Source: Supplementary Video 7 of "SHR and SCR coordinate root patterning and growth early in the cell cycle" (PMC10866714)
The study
The authors film living Arabidopsis roots for up to two days and measure two transcription factors, SHR and SCR, in single nuclei, to study how they relate to each other and to the type of cell division.

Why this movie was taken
It is an example of the light sheet time courses used for measurement. The root is a shr2 mutant carrying a dexamethasone-inducible SHR-GFP (green), SCR-mKATE2 under the SCR promoter (magenta in the caption, looks red in the frames) and H2B-CFP in nuclei (cyan/blue, used for normalization). It was induced with dexamethasone (10 µM in the caption; the main text lists 40, 20 and 0.4 µM for light sheet, so the dose is unsure). One panel: a registered 3D reconstruction of a growing root. Spheres added toward the end mark nuclei detected by Imaris software; they are not a biological signal. Images were taken every 15 min; the printed clock (h:min:s) runs from 01:40:00 to 51:25:00. Scale bar length is not stated.

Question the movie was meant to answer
Where, when and how strongly do the SHR and SCR signals appear in the root after induction, if at all?

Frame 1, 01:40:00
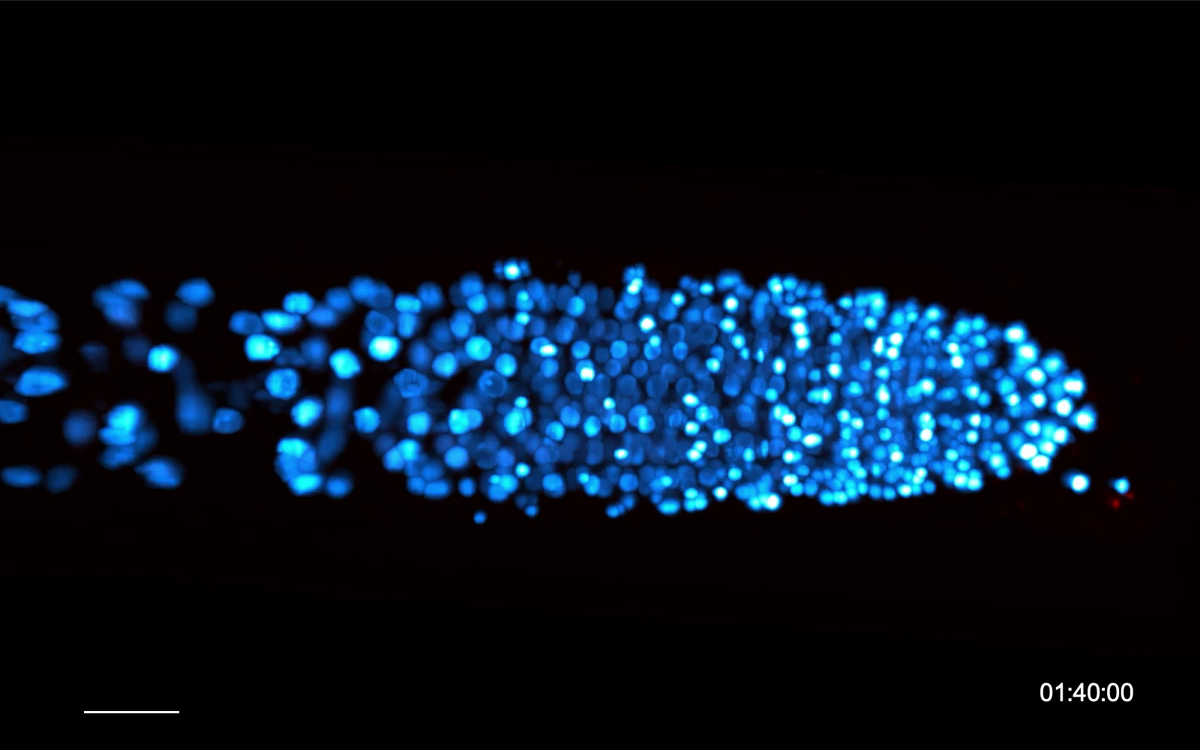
The root is still in its mutant state: H2B-CFP marks nuclei throughout, but neither SHR-GFP nor SCR-mKATE2 is visible in any of them. The meristem packs small nuclei tightly behind the root cap, while toward the shoot the nuclei are larger and farther apart, as expected where cells stop dividing, elongate and often endoreduplicate.

In wild-type roots, SHR is made in the central stele and moves one layer outward, where it switches on SCR. The two proteins bind each other, SCR holds SHR in the nucleus, and together they raise SCR further and promote the formative division, parallel to the root axis, that splits ground tissue into endodermis and cortex. Without SHR, shr2 keeps a single ground tissue layer lacking endodermal identity, with little SCR. Dexamethasone should restore SHR, so the movie can show when SHR accumulates and whether SCR follows, nucleus by nucleus, with the histone signal as reference.

The absence of signal at 1 h 40 min probably means that transcription, translation and fluorophore maturation have not yet yielded detectable protein, though low levels could be hidden beneath the strong CFP. The few red specks lie beside cells coming away at the tip, outside the meristem, and are more likely autofluorescence than SCR.

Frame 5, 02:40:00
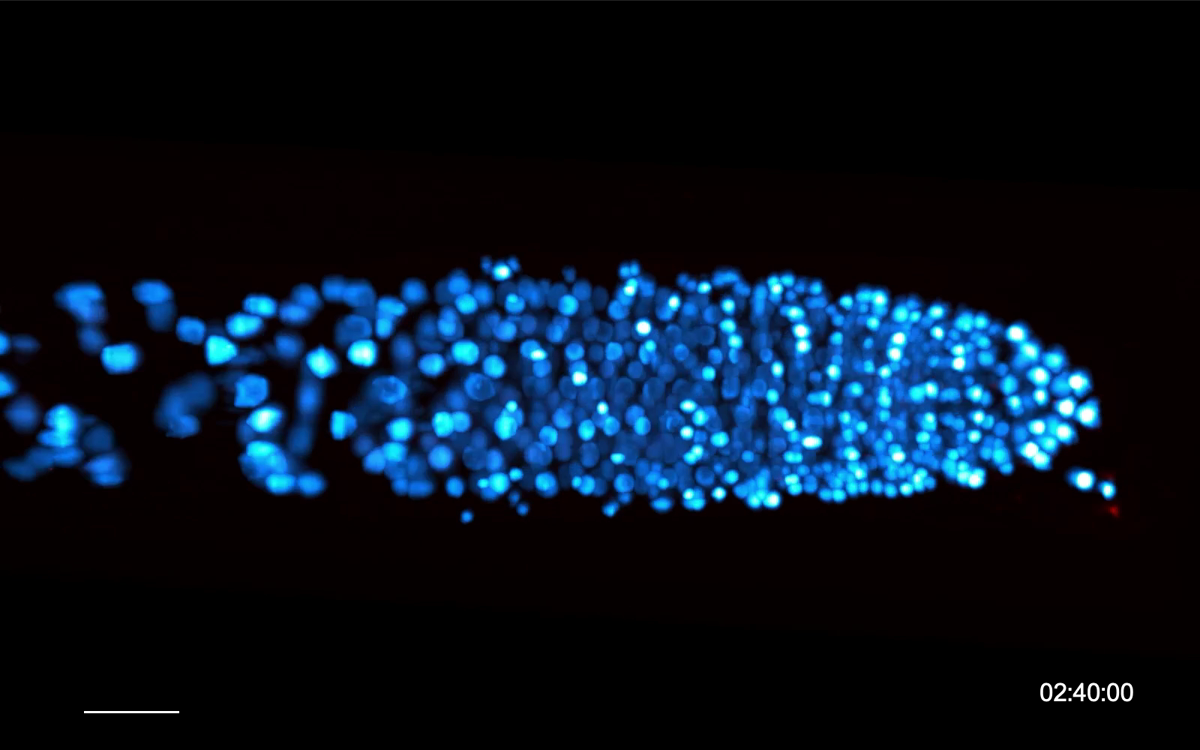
The root keeps growing while neither SHR-GFP nor SCR-mKATE2 has become detectable, so 2 h 40 min still falls within the lag before visible protein, or SHR remains too low to show over the CFP. The red specks stay with the loose cells beyond the cap and appear in no meristem nucleus, which fits autofluorescence.

Because the reconstruction is aligned to the tip, growth shows as nuclei being carried shootward. Those near the tip barely move, those in the upper meristem shift a little, and those farther up move several times as far. This gradient means that each cell is displaced by the summed expansion of all the cells between it and the tip, with the steepest increase where cells leave the meristem and elongate, probably by turgor-driven wall extension. The mutant root is therefore alive and growing before SHR appears, although the uneven steps between time points do not give a reliable growth rate.

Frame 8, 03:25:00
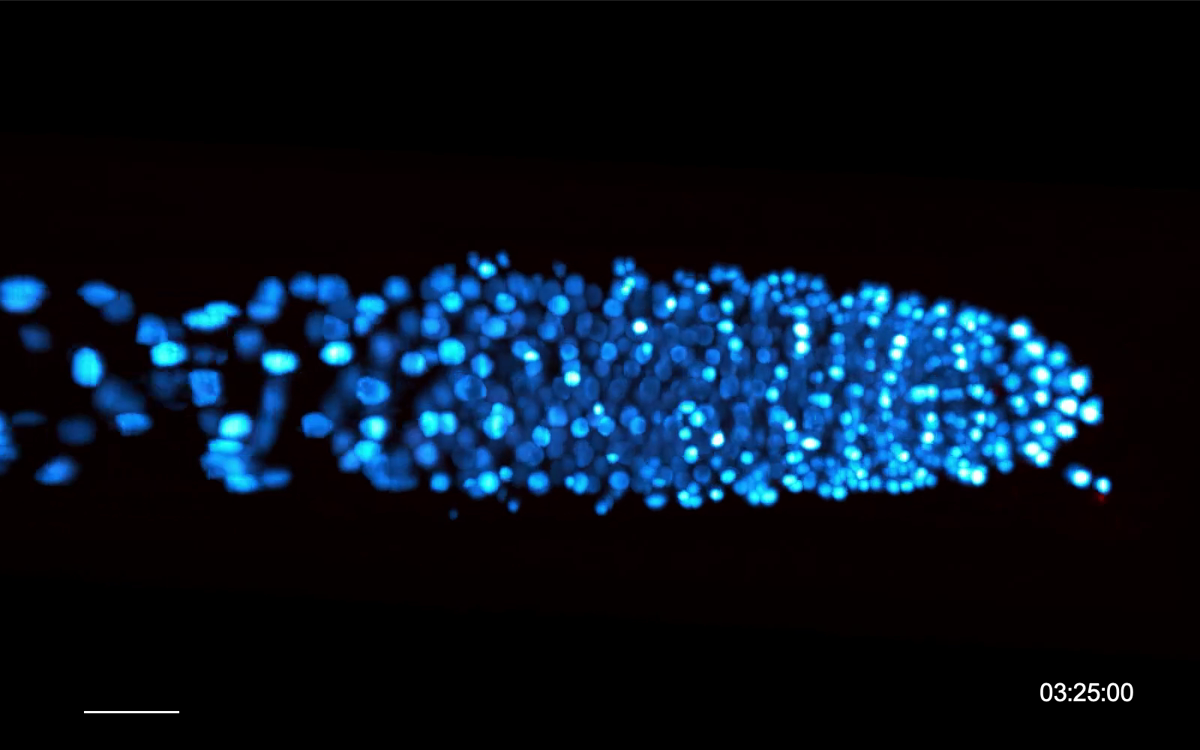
The root is still in the lag before detectable induction. At 3 h 25 min no nucleus shows SHR-GFP or SCR-mKATE2, so there is no sign that the SHR-SCR circuit has restarted, although weak GFP could still be hidden by the CFP. The red speck beside the detached cap cells fades and again marks no meristem nucleus.

Growth continues. Meristem nuclei hardly shift, while those in the elongating region are carried steadily shootward, as expected if expansion below them adds up.

Some nuclei there do not simply follow this flow. One bright nucleus in the elongating region lags its neighbours, drifts briefly back toward the tip, then moves shootward and becomes taller across the root axis. It is probably moving inside its elongating cell. In other Arabidopsis root cells, actin and myosin move and reshape nuclei, but the frames cannot identify the motor here. Nuclear displacement is therefore only an approximate measure of cell growth in this zone.

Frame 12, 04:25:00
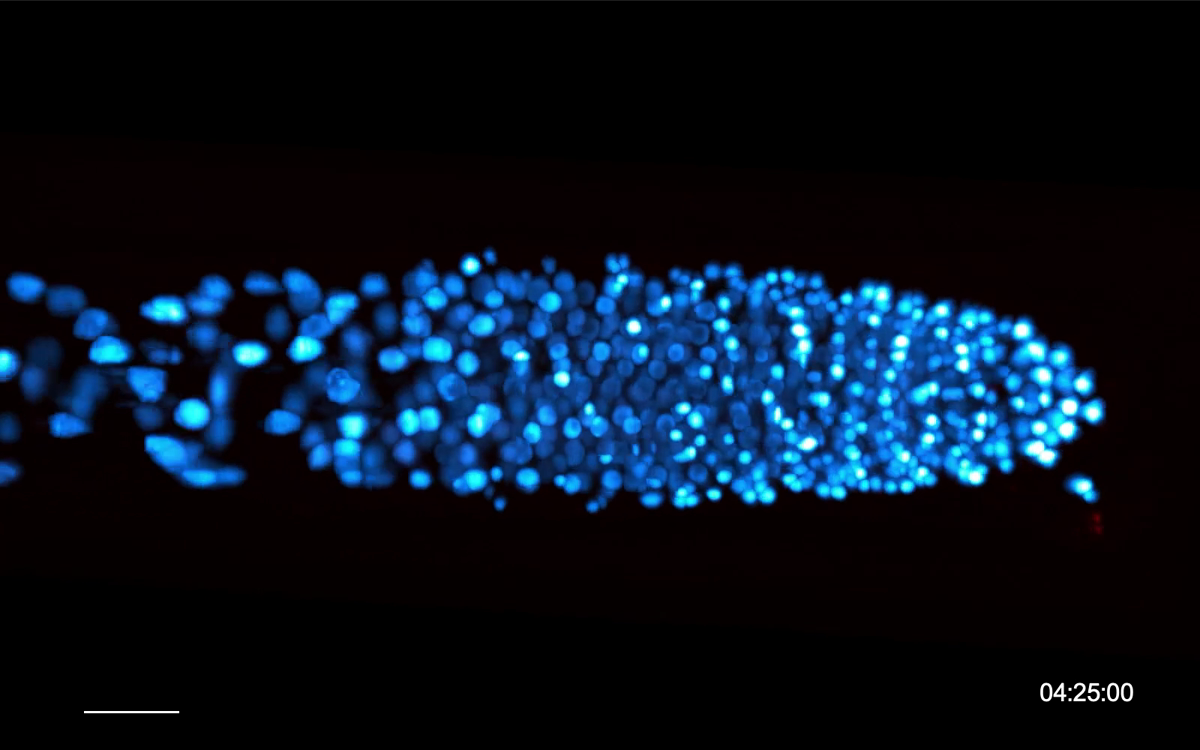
At 4 h 25 min the root is still growing without detectable SHR-GFP or SCR-mKATE2 in any nucleus. Induction therefore remains in its lag, or SHR is too low to see over the H2B-CFP, and the lack of SCR fits a circuit not yet restarted.

Growth again comes mostly from cells leaving the meristem. Over this hour mid-meristem nuclei barely move shootward, those at its upper end shift several times as far, and those in the elongating region go furthest, opening wider gaps, probably as vacuoles enlarge and walls yield to turgor. The apparent standstill between 3 h 55 and 4 h 10 is probably a repeated image, since every nucleus is identical, not a pause in growth.

In the elongating region, a bright nucleus separates from a flattened group and looks rounder, through differential cell growth, nuclear movement or both. The red specks now lie clear of the loose cap nuclei, further evidence against nuclear SCR.

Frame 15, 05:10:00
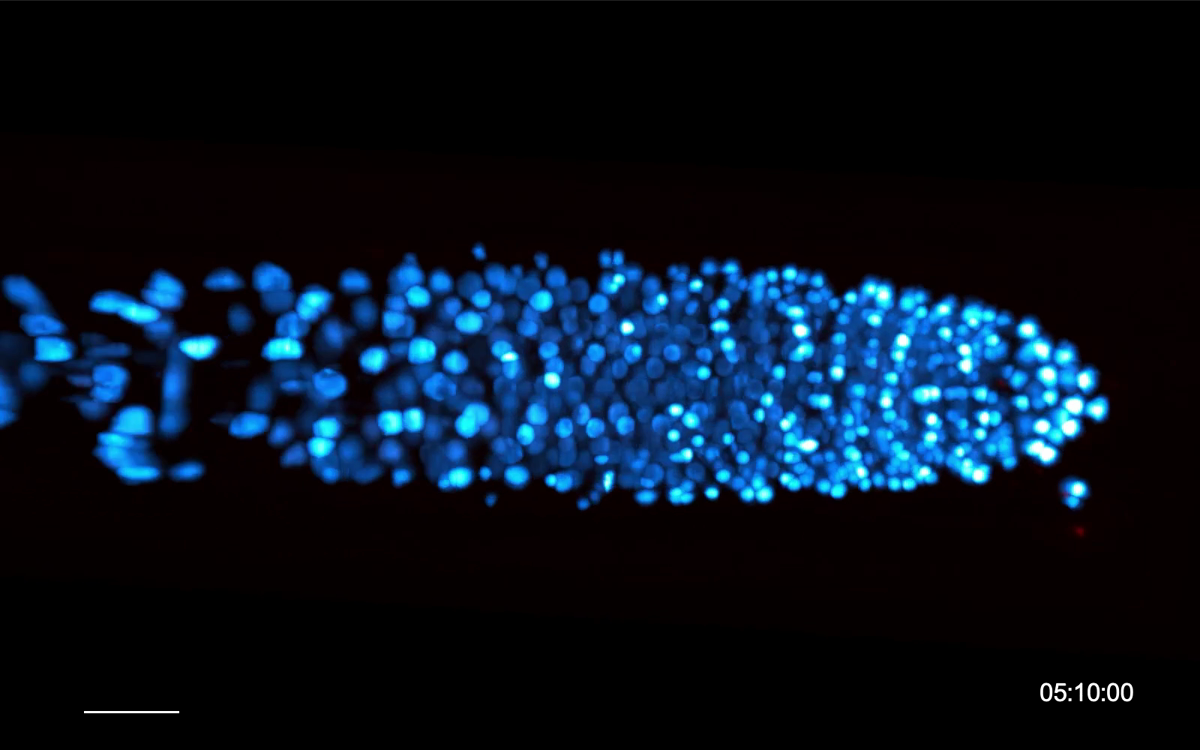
At 5 h 10 min the shr2 root is still in its lag. SHR-GFP and SCR-mKATE2 remain undetectable, so nothing yet indicates that SHR has returned or SCR has been switched on. The red specks beside the shed cap cells dwindle to one.

Growth continues with the same gradient: mid-meristem nuclei shift only slightly shootward, while those in the elongating region travel several times as far. Two nuclei at the root's flank that had been almost touching draw apart, probably as their cells lengthen, though nuclear movement could contribute.

The nucleus that had rounded up beside the flattened group now outpaces its neighbours, shifts sideways to rejoin the group and becomes flat-sided. This reversal makes differential growth alone a poor explanation and favours nuclear movement or reshaping within the cell.

At the meristem's edge, one narrow, bright H2B-CFP bar lies across the root axis. It may be a metaphase plate preparing to lengthen a cell file, but one time point cannot confirm division.

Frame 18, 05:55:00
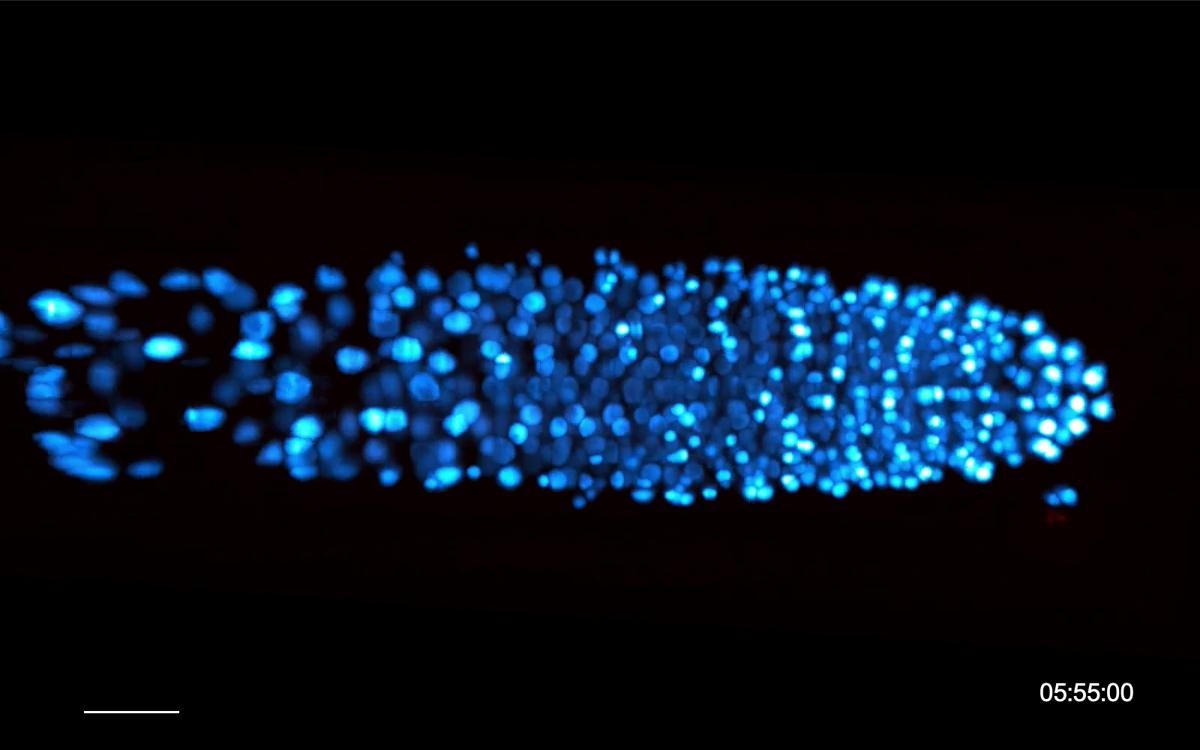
The shr2 root shows no visible induction in this view at 5 h 55 min. No nucleus shows SHR-GFP or SCR-mKATE2, and the faint red specks remain beside the shed cap nuclei, outside the root. Median sections of the same image series are also close to the detection limit for stele GFP at this point, so SHR is only beginning to accumulate.

The candidate metaphase plate at the meristem's edge completes mitosis. The single H2B-CFP bar becomes two parallel bars at 5 h 25 min, and by 5 h 40 to 5 h 55 min these are two daughter nuclei, spaced farther apart along the root axis and rounding up. The cell has therefore divided across its file, which lengthens the file, and the mutant meristem is proliferating before SHR becomes visible.

The elongating region continues to drive growth: its nuclei are carried shootward in nearly equal steps, while mid-meristem nuclei hardly move. The flat-sided nucleus becomes lens-shaped, pointed along the root axis. It is probably drawn out as the cell lengthens and the vacuole and cytoskeleton press on it, though turning within the cell could look similar.

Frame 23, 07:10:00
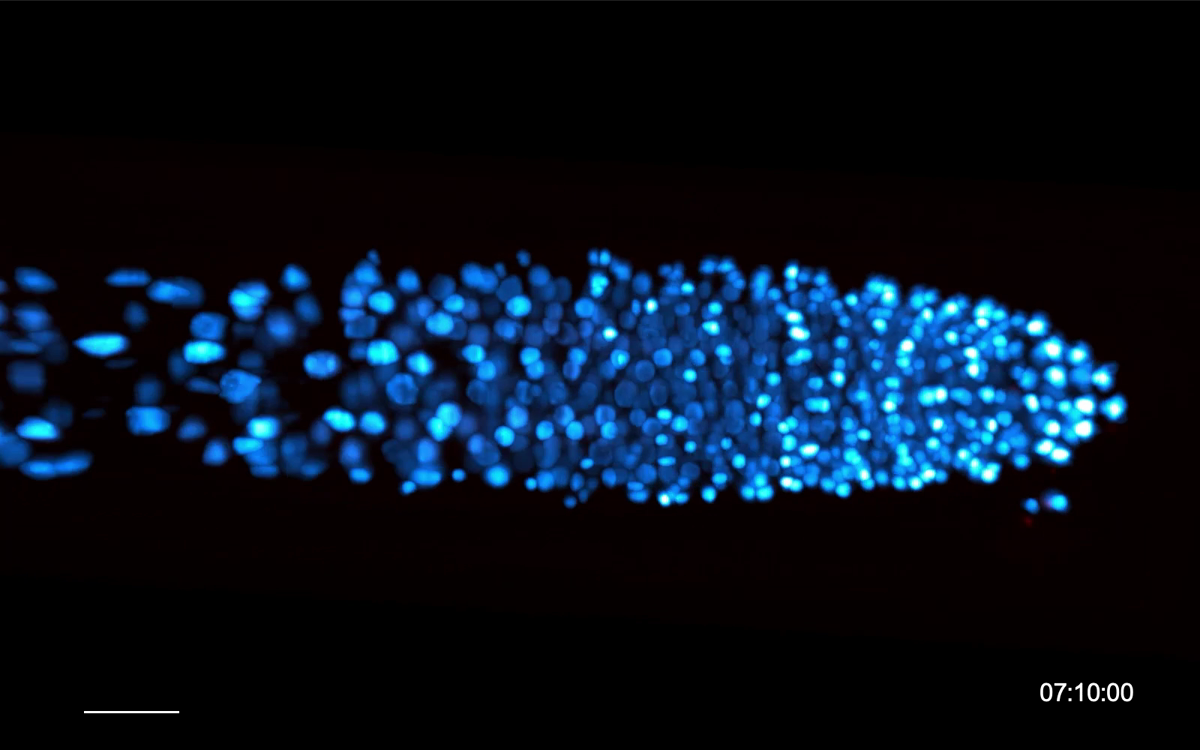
The shr2 root has probably begun to accumulate SHR out of sight. No nucleus shows SHR-GFP or SCR-mKATE2 in this view at 7 h 10 min, but median sections of the same image series already show weak GFP along the stele by about 7 h on this clock, with no SCR. The H2B-CFP of overlying cells hides it here. A thin red streak appears briefly between nuclei in the elongating region, but has no nuclear shape and does not last, so it does not indicate SCR.

Elongating cells continue to carry nuclei shootward. One bright oval nucleus becomes a slender spindle along the root axis, probably stretched within a lengthening, vacuolating cell. Another, nearby, turns blocky instead, so nuclear shape does not follow elongation uniformly. A neighbouring nucleus keeps a dark centre, probably a nucleolus, where histone-bound chromatin is sparse.

In the upper meristem, a large pale nucleus condenses into closely paired bright bars at 6 h 55 min. By 7 h 10 min the shootward set has moved away and is dimmer, while its sister is probably hidden by a bright neighbour, so this is most likely anaphase of a file-lengthening division. The outermost cap nuclei move slightly tipward, consistent with cap cells being pushed outward, although alignment could contribute. The shed pair falls behind the advancing tip.

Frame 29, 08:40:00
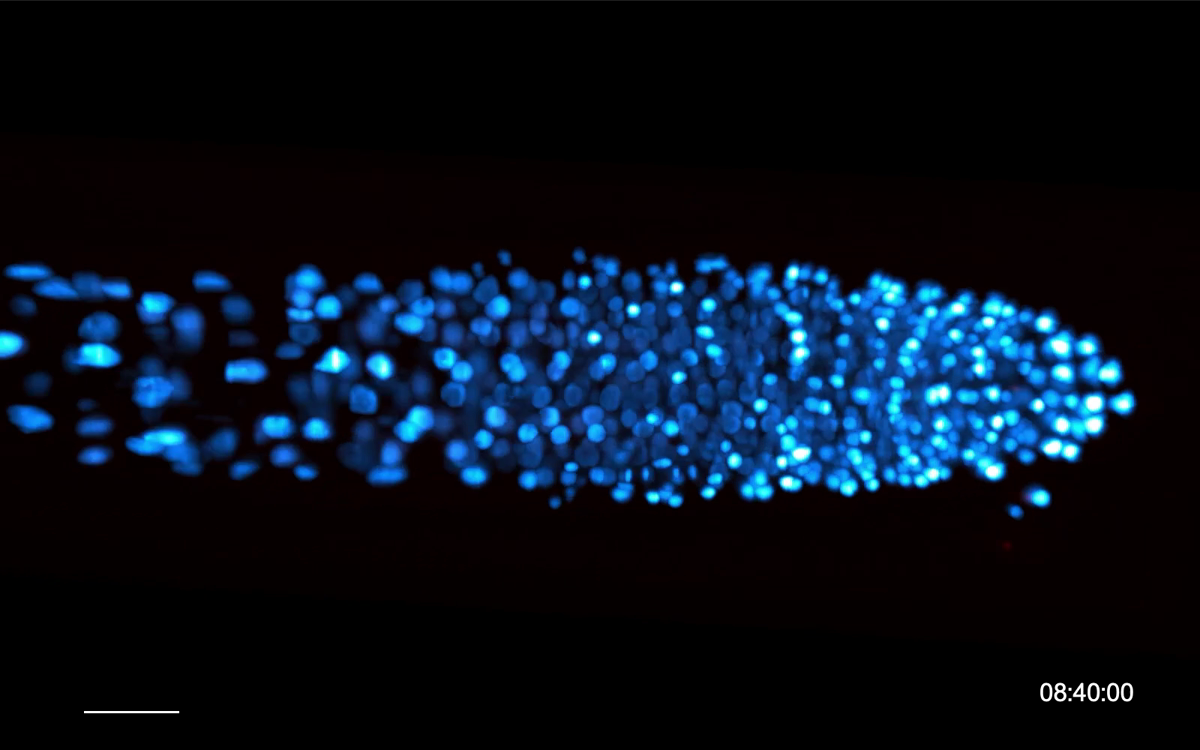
The shr2 root shows no clear induction in this view at 8 h 40 min, although SHR is accumulating beneath. Median sections of the same image series show GFP strengthening along the stele, while the overlying H2B-CFP conceals it here. Nuclei in two rows beside the stele, in the upper meristem, take on a very faint red tint, about twice that of outer nuclei. This could be low SCR in the ground tissue, but the sections show no matching rise, so overlap or bleed-through is as likely. Red specks outside the root, including ahead of the tip, behave like loose autofluorescent material.

Cell expansion continues to carry nuclei shootward, many times farther in the elongating region than in the mid-meristem. Along one flank, two overlapping nuclei draw apart; one runs ahead while the other lags, probably because their cell files expand unequally or the nuclei move within their cells. Another nucleus changes from rounded and dark-centred to a block.

On the opposite flank of the meristem, two large nuclei in one file condense at 8 h 25 min, and each becomes a pair of narrow H2B-CFP bars lying across the root axis at 8 h 40 min. The two neighbouring cells are therefore in anaphase together, and both divisions lengthen the file, so proliferation continues before SHR is visible in this view.

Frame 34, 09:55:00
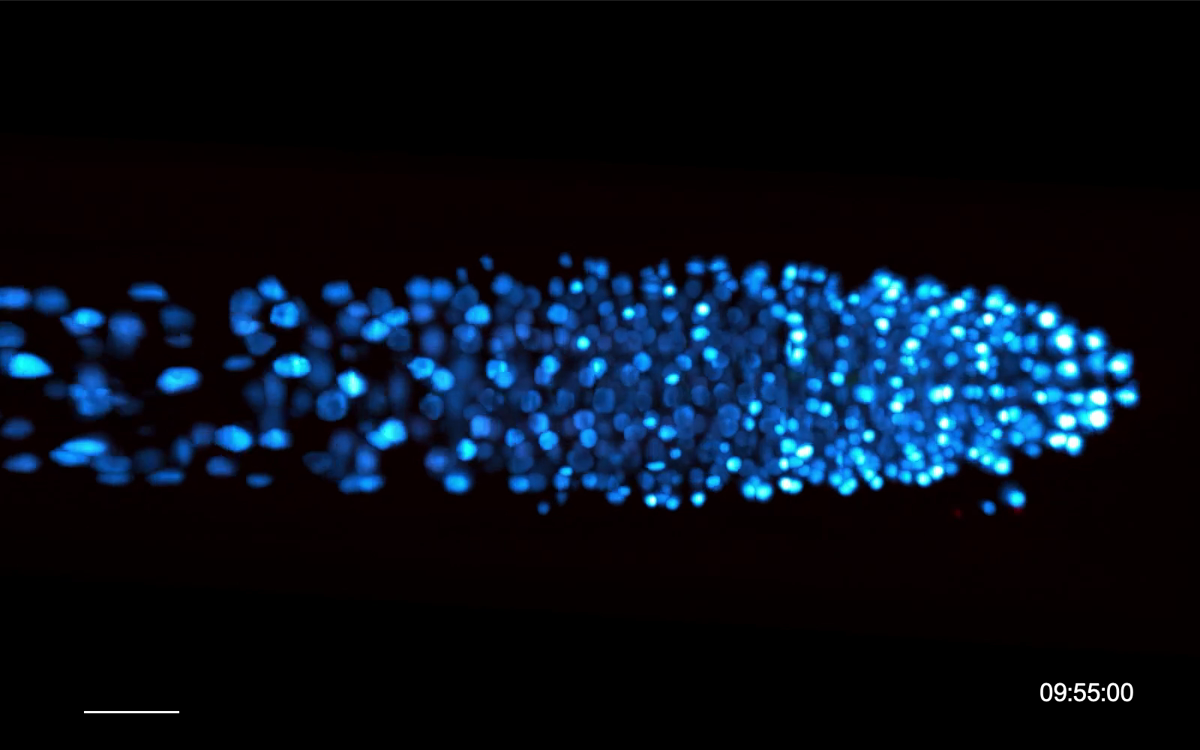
The shr2 root is still growing without a clear response in this view at 9 h 55 min, although median sections of the same image series show SHR-GFP strengthening along the stele. Here the GFP is at most a trace over H2B-CFP. SCR-mKATE2 is not evident near the stem cell niche, and the faint tint in the rows beside the stele stays ambiguous. Red specks again sit beside the shed cap cells, which drop further behind the tip, as expected once they no longer move with the root.

The paired mitoses on the meristem flank finish. By 9 h 10 min the narrow bars have given way to rounded, dimmer nuclei lying farther apart along the same file, which fits chromosomes decondensing in daughter cells, although not every daughter can be followed through overlapping neighbours.

Cell expansion keeps carrying elongating-region nuclei shootward, many times farther than mid-meristem nuclei. The identical nuclei at 8 h 40 and 8 h 55 suggest a repeated image, not a growth pause. The blocky nucleus rounds up, then becomes a tapered, oblique oval whose tilt changes within about 15 min. Such rapid change favours turning or reshaping within the cell, probably by the cytoskeleton and vacuole, over stretching by growth alone.

